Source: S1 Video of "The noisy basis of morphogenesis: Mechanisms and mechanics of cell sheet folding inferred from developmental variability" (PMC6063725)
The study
The authors film embryos of the multicellular green alga Volvox globator (wild-type strain, untreated) inside their parent spheroids during inversion, a stage of cell sheet folding. They trace the embryo outlines, measure how they vary between embryos, and compare them with an elastic model.

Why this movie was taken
It is an example of the basic recordings. Before inversion the embryo is a thin, roughly spherical sheet of several thousand cells in a fluid-filled vesicle. The parent is held in agarose and imaged by light sheet microscopy (SPIM). The only signal is chlorophyll autofluorescence; there is no added label. Left: maximum-intensity projection of the z-stack (green). Right: midsagittal cross-section, colour showing image intensity, with the computer-traced outline of the cell sheet as a dark line. Stacks were taken every 60 s; the printed clock is in minutes, from 0' to 65'. Scale bar 50 µm.

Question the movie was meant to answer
How does the shape of the embryo's cell sheet change over time, where and when?

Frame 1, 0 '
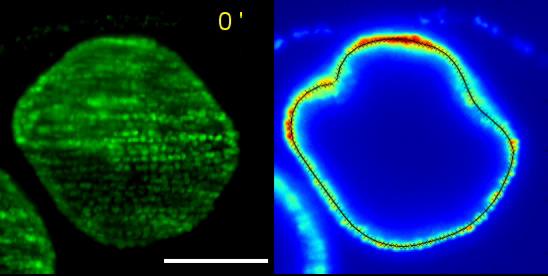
The *Volvox* embryo is a closed, one-cell-thick sheet around a fluid-filled cavity. Its cells are joined by cytoplasmic bridges left from incomplete divisions, and the ends that will bear flagella face inward, so the embryo must turn inside out before it can swim. Earlier work on *V. globator* ("type B" inversion; PMC3324393) shows how: cells near the equator become wedge-shaped as the bridges come to lie at their narrow outer ends, bending the sheet inward. The posterior hemisphere contracts and moves into the anterior one, then the phialopore opens at the anterior pole and the anterior sheet peels back over it. The movie asks when and where the sheet bends, using chloroplast autofluorescence to trace it; bridges and detailed cell shapes are not resolved.

The embryo is at or just before the onset of inversion. It is about 90–110 µm across and has lost its spherical form: the sheet carries a sharp notch on one flank and a shallow inward bend on another. Either could be the start of invagination, but *V. globator* sheets also form passing dents just before inversion, so a dent alone does not locate the bend region. The chloroplast signal is denser on one side and well separated on the other, which may reflect packing or uneven illumination and focus; it does not tell which half is posterior. The outline is continuous, with no open phialopore in this section.

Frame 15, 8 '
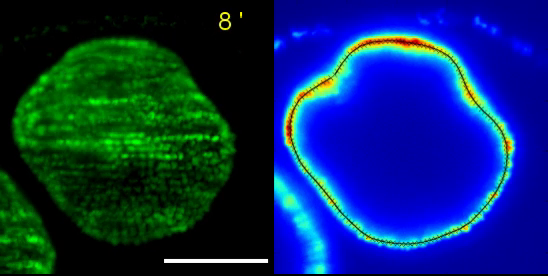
The embryo is in a slow, early phase in which bending builds up on one flank while a dent elsewhere relaxes. On the flank that was only shallowly bent, chlorophyll signal builds up at the fold, and the projected silhouette becomes indented there, most clearly after 6'. This fits more cells joining a bend region and packing as wedges, probably pulling their neighbours together through the bridges, though individual shapes are unresolved.

The sharp notch does the opposite: its corner softens and the sheet beside it flattens into a slope. A fold that loosens while another tightens is more likely a transient dent in a slack sheet, of the kind known before inversion in *V. globator* (PMC3324393), than the invagination itself. Neither half has moved inward. The widest shoulder draws in by about 2 µm and the far pole by 1–2 µm, and the section's circumference falls by about 2%, suggesting slight overall contraction. The section's outline remains closed.

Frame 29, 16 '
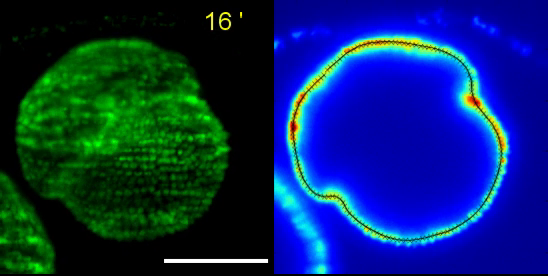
The sheet is now establishing the bend region on both flanks. The existing bend tightens into a sharp notch with concentrated chlorophyll signal. On the far flank, a new concavity appears by about 11' and becomes a hooked fold by 16', with most sharpening after 13'. In projection, from 15' a bright oblique band spans part of the surface between these sites, fitting a ring of bending cells whose flanks start minutes apart. Wedging is the probable driver, with curvature localised where cells narrow at one end.

The sharp dent present at 0' flattens away by about 13' without becoming a fold, so the sheet was slack there rather than invaginating. The two folds set the inversion axis at right angles to the line joining them. Which side of that line is posterior cannot yet be told, because neither half has clearly moved inward.

Both flanks draw in by about 2 µm, consistent with continuing mild contraction. No opening is visible in the section.

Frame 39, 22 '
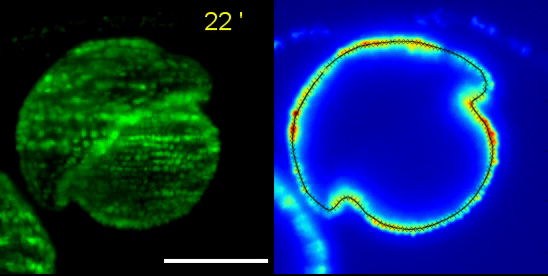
The bend region now works as a continuous hinge, and one hemisphere is starting to sink into the other. On both flanks the folds become deep hooks. Between them, the oblique band of concentrated chlorophyll becomes nearly continuous across the near surface, as expected for a belt of wedge-shaped cells.

The hemisphere with orderly rows of chloroplasts draws toward this belt: its pole advances by about 5 µm, more than half of it after 20', and its flank comes in by a similar amount. The opposite hemisphere largely holds its outline, while its rim grows out over the fold as a lip on both sides. In type B inversion the posterior is the half that moves in, so the moving half is probably the posterior.

The sheet is dimmer in both lips, fitting flatter, more spread cells; elsewhere, *V. globator* cells just anterior to the bend become disc-shaped (PMC3324393). Posterior contraction probably adds to the wedging, since the moving half is shrinking as well as shifting. The outline remains closed.

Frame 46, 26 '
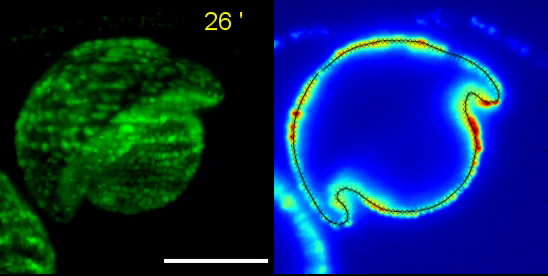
The posterior hemisphere is now moving into the anterior one at a steady, faster pace. Its pole and flank each advance by about 7–9 µm in four minutes, roughly 2 µm per minute and at least twice the previous rate. The posterior also becomes visibly smaller and rounder, so contraction still seems to accompany the wedge-driven bending. The far anterior wall stays almost still.

Around the hinge, the anterior rim extends several micrometres over the posterior as curled lips, and the sheet doubles back beneath them. The chlorophyll-rich belt broadens, probably because more cells join the bend, although overlapping layers in the projection would also widen and brighten it. Next to this belt, anterior chloroplasts separate and the sheet stays dim, fitting spread, disc-shaped cells. The whole section outline lengthens by about 7% even as the posterior shrinks, which supports real stretching of the anterior sheet. Such a stretched rim would probably make room for the posterior to pass. No phialopore is visible in the section.

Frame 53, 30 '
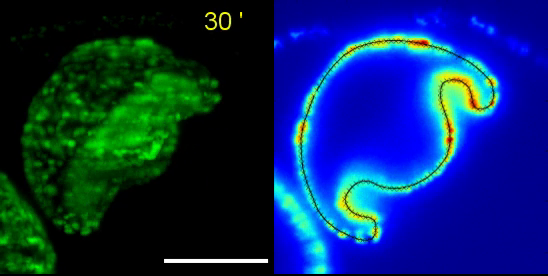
The posterior hemisphere is now sinking into the anterior one faster, at about 3–4 µm per minute compared with roughly 2 before. Its pole travels about 14–15 µm and ends nearly level with the anterior rim. The tight hooks on both flanks open into deep, rounded pockets, with stronger chlorophyll signal in the folded sheet. This fits a broader zone of bending cells, probably helped by posterior contraction, as the hemisphere's neck also narrows.

The anterior rim curls further around the pockets. One side extends well past its earlier position while the other barely moves, and the line joining the two lips turns by about 10°, so part of this is rotation of the embryo. Across the anterior hemisphere, orderly chloroplast rows give way to sparse, scattered spots, suggesting that cell flattening and spreading reach beyond the rim. This agrees with the wave of disc-shaped cells that runs from rim to anterior pole in other *V. globator* embryos (PMC3324393); the section outline lengthens by a further 7%, as stretching would predict.

The area enclosed in section falls by about a fifth while the outline stays closed, so fluid probably escapes, perhaps between cells, which are held by bridges rather than sealed junctions, or through an opening outside this plane.

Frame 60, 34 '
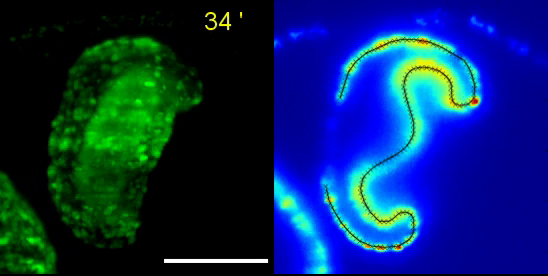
The embryo is opening its phialopore at the anterior pole while the posterior hemisphere sinks out of sight behind the rim. The far anterior wall first draws in, by up to 12 µm on one side, and breaks into separate chloroplast spots. By 33' it has almost lost its chlorophyll signal over some 30 µm, and by 34' the section shows a gap of about 40 µm. Faint signal persists across it, so a few spread cells or nearby out-of-plane edges may remain. In *V. globator* the phialopore is a circular hole, and it opens as anterior cells stretch and their bridges to the parent snap (PMC3324393); in another embryo of this study, cells clustered at the pole become strung out along the rim. Tension in the stretched anterior sheet probably drives the parting. The opening lies opposite the invaginating half, which identifies that half as posterior, and is a likely route for fluid loss.

The gap is off-centre in this section: one anterior flap measures about 100 µm from fold to free edge, the other about 70. The posterior's rounded bulge unfolds into an S-shaped sheet between two wide pockets, so much of its original curvature has gone. One lip extends and curls by nearly 20 µm while the other retreats by about 9 µm; as the line between them turns by nearly 20°, much of this is rotation. The anterior has not yet peeled back from the new opening.

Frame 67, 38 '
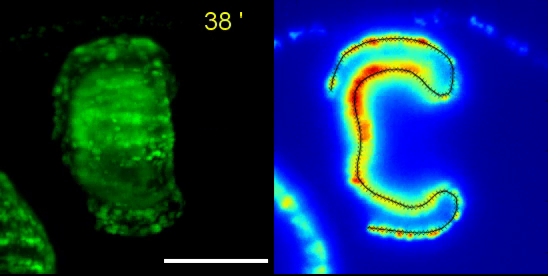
The posterior hemisphere has now turned almost inside out, and the anterior sheet is starting to draw back from the phialopore. The middle of the posterior sheet advances about 26 µm, at roughly 5–6 µm per minute at first and about 7 after 36', so its S straightens into a cup bulging toward the opening, with only a shallow dent left. Bending near the hinge probably pulls it through, perhaps helped by elastic unbending, since the middle moves fastest as its old curvature disappears.

The phialopore widens from about 40 to 70 µm. Both anterior flaps shorten by a similar 13 µm or so, fitting cells beginning to roll over the rim, though contraction would also do this. One edge nevertheless moves by nearly 30 µm and the other only about 5 µm.

That difference comes largely from rotation: the lip that had been extending advances by a further 20 µm, the opposite one keeps retreating by about 9–11 µm, and the line between them turns by about 25° in the same sense as before. Chlorophyll signal strengthens along one stretch of the posterior sheet; denser packing, fewer overlying cells or uneven illumination could each explain it.

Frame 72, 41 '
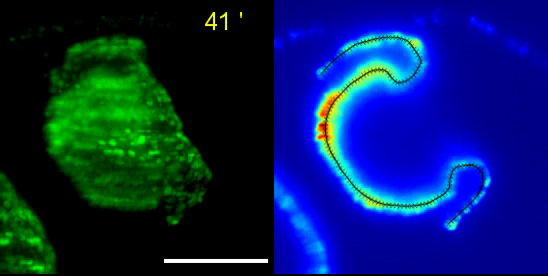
Peeling of the anterior hemisphere now takes over as posterior inversion finishes. The middle of the posterior sheet loses its last dent by about 40' and becomes a smooth convex cup, its advance slowing from about 7 µm per minute to roughly 4. Most of its stored curvature has therefore probably already been released.

The phialopore widens from about 70 to 95 µm. One anterior edge retreats steadily at some 12–15 µm per minute, exposing the posterior beneath. That flap, the shorter one since the opening formed, shortens from roughly 45 to 30 µm while the inverted sheet beside it lengthens, which favours cells rolling over the rim rather than contraction alone. In other *V. globator* embryos, disc-shaped cells turn pencil-shaped as they pass the rim, a change that spreads toward the phialopore (PMC3324393), but cell shapes are unresolved here.

The opposite flap shortens by about 15 µm and remains much longer. The line between the rims turns by about 40°, continuing and speeding up the rotation of the whole embryo, which exaggerates the difference in edge movement.

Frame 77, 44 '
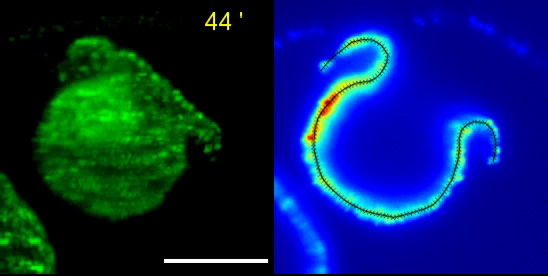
The anterior sheet keeps peeling over both rims, carrying more cells onto the inverted side while the posterior rounds from a cup toward a sphere. The flap that was nearly finished shortens by about half, to roughly 15–20 µm. The longer one loses about 20 µm, so it still lags. On the near side, the lip of scattered chloroplasts withdraws to a narrow collar, uncovering the smoother posterior sheet.

The free edges no longer separate: the phialopore stays near 95 µm across the section although both flaps shorten. It is therefore probably at its widest, stretched around the inverted half, which agrees with earlier observations that the opening grows to slightly exceed the inverted posterior (PMC3324393). The collar's chloroplasts remain sparse, fitting cells still spread.

The rims turn together by about 20°, continuing the whole-embryo rotation, which explains much of one rim's apparent 20 µm movement. The brightest chlorophyll patch does not turn with them, so it probably reflects illumination more than packing.

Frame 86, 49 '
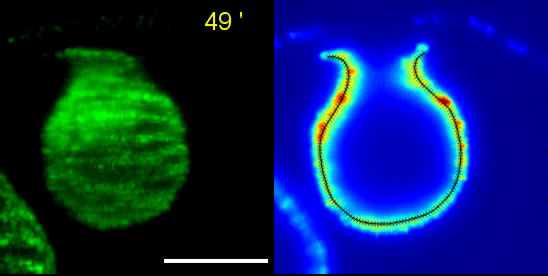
The embryo has passed the widest point of opening and is drawing the phialopore closed as the last anterior cells turn over. The free edges, about 95 µm apart at 44', come together at roughly 10 µm per minute on average from 45', reaching 45–50 µm, while the neck beneath them narrows from about 50 to 32 µm. The cup thus becomes a flask whose belly hardly changes width.

Both flaps shorten to small flares. The shorter one swings from hanging beside the posterior to pointing outward, then almost along the axis; the lagging one largely catches up, so peeling is now nearly symmetric. On the near side, the scattered collar becomes a compact, continuous rim, suggesting that spread cells narrow and pack together as they pass the bend. That narrowing, plus elastic recoil of the stretched rim, probably drives closure. The opening's axis also turns by about 30°, continuing the rotation.

Brighter patches lie on both flanks below the neck, but the main one has kept its place as the embryo turned, as expected if it comes from illumination rather than from a fixed group of cells.

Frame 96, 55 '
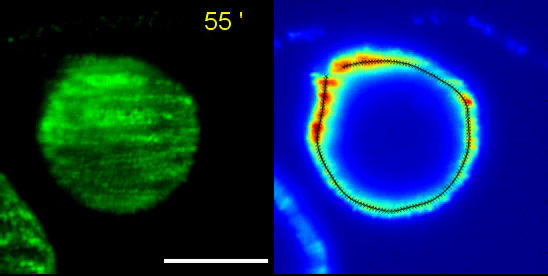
The embryo has turned its last anterior cells over and is now closing into a sphere, with its flagellar side outward. The free edges, nearly 50 µm apart at 49', draw to about 30 µm within a minute, then more slowly to roughly 10 µm. Signal appears between them from 51', probably the shrinking rim just out of plane.

The neck's inward curve is lost by about 54': one flare straightens first, while the other stands as a small lip until about 52', then folds flat onto the convex contour. The sheet shortens by about 9 µm along the flask's axis and widens by about 4–5 µm. This suggests that bending at the rim is released and elastic relaxation rounds the sheet, probably helped by spread cells narrowing.

One edge sweeps almost 40 µm while the other moves about 10 µm, and the line between them tilts by about 20°, combining closure with probable continued rotation. The bright flank patch again stays in place as the opening tilts.

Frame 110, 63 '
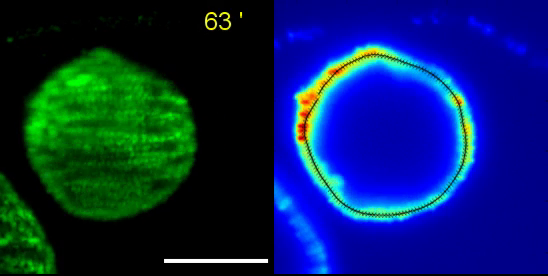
The embryo has shut its phialopore and finished inversion: a closed sheet with its flagellar side outward. The free edges, about 10 µm apart at 55', are roughly 6–7 µm apart by 56', and by 58' chlorophyll signal runs unbroken across the former gap. Whether the rims are only pressed together or joined cannot be seen; elsewhere in *V. globator*, the cells stay bridged for life and matrix secretion begins at about this stage (PMC3324393).

The closed sphere now expands slightly. Between 55' and 63' its section gains about 10% in area and 8% in outline length, and its projection grows by a similar amount. This fits the change described just after inversion in *V. globator*, when tall, narrow pencil-shaped cells shorten and widen into columns, although rotation could also shift the section and cell shapes are unresolved here.

The curvature is nearly uniform, but not fixed. The embryo is oval at 58–60', more angular at 62', and carries a blunt peak with flatter flanks at 63'. Such passing deformations fit the brief dents known in *V. globator* after as well as before inversion. The bright flank patch persists in place as shape changes, favouring illumination over cell packing.

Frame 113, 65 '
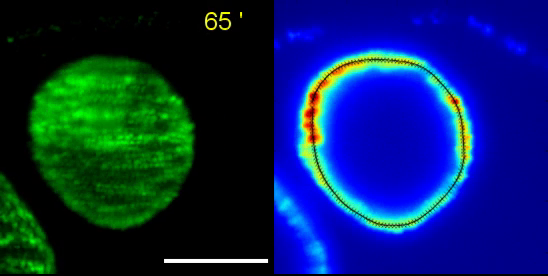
The embryo stays closed but keeps changing shape, so inversion is complete while the new sphere has yet to stiffen. The blunt peak seen at 63' is gone by 64' without any gap reopening, and the opposite end flattens, then bulges outward into a rounded taper at 65'. The section changes from about 78 by 78 µm to about 80 by 74 µm. Such quick reversals match the sporadic denting reported shortly after inversion in *V. globator*, which stops within about an hour (PMC3324393). Its cause is not visible here; a flexible sheet could be deformed by fluid movement, contact or residual stress, and rotation could bring different profiles into the section. The bright flank patch again keeps its place, as illumination would predict.

Overall, the sheet bent first in a belt around the embryo, the posterior moved through it fastest at about 34–40', and the anterior peeled until closure near 58'. The embryo ends about 20% narrower than its initial mean diameter of roughly 100 µm, and was narrower still at closure. This implies lost fluid and probably a smaller sheet of more narrowly packed cells that have begun to widen again.

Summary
The *Volvox* embryo turns a closed, one-cell-thick sheet inside out so its flagellar ends face outward. In known type B inversion, wedge-shaped cells joined by cytoplasmic bridges bend the sheet, while contraction and spreading elsewhere help it pass through itself (PMC3324393). Only chloroplasts are seen here, so these cell changes are inferred.

The embryo began slack and dented. A bend built up on one flank by 8', on both by 16', and was a continuous hinge by 22'. The posterior hemisphere shrank and sank into the anterior, accelerating from about 2 µm per minute at 22–26' to about 7 at 36–39', when elastic unbending probably helped. The section outline lengthened by some 15% between 22' and 30', fitting a stretched anterior sheet. The phialopore opened at 33–34'. The anterior then peeled back as the opening widened to about 95 µm by 41'. From 45' the rim narrowed, making a flask by 49', and the opening closed near 58'. The whole embryo rotated throughout these steps. The inverted sphere then expanded slightly and was still deforming at 65', about 20% narrower than at the start.

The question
The movie answers this clearly for one embryo's midsection. The sheet bends first in a ring between the hemispheres (8–22'). The posterior then moves through that ring and flips, fastest at 34–40'. The anterior pole opens at 33–34', its flaps roll back until about 49–55', and the rim closes by 58'. Bending, posterior contraction, anterior stretching and closure therefore overlap in time but dominate different regions.

The answer is only partial in three dimensions and for causes. Rotation may have moved the section off the midline, cell shapes are unresolved, and forces were not measured. One embryo cannot show which differences are typical.

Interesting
1. The embryo carried a sharp dent at 0' that vanished by about 13', away from the final bend, and deformed again at 62–65'. Brief denting before and after inversion is known in *V. globator*, but it is said to end when inversion starts; here a dent lingered while the bend was forming. I am fairly sure it was not the invagination. Its cause is open: slackness, confinement or cell activity. Filming earlier stages, or embryos freed from the parent, would test this.

2. The area enclosed in section shrank by about a quarter between 22' and 30', before the section showed an opening. Fluid may leak between cells, which have bridges but no sealing junctions, or through an out-of-plane phialopore. I am moderately sure of the shrinkage, less of the route. Volumes from the full stacks, plus a fluorescent tracer in the vesicle fluid, would test both.

3. One anterior flap finished peeling several minutes before the other, yet they had nearly evened out by 49'. The imbalance was there from the start: at 34' the flaps measured about 100 and 70 µm in section, so the phialopore opened off-centre or the section was oblique. Elastic coupling around the rim could have evened them out. I am sure of the difference in section, but not of its cause; rotation, by about 140° between 25' and 49', exaggerates the edge movements. Tracking cells around the rim in three dimensions, or ablating one side, would test this.

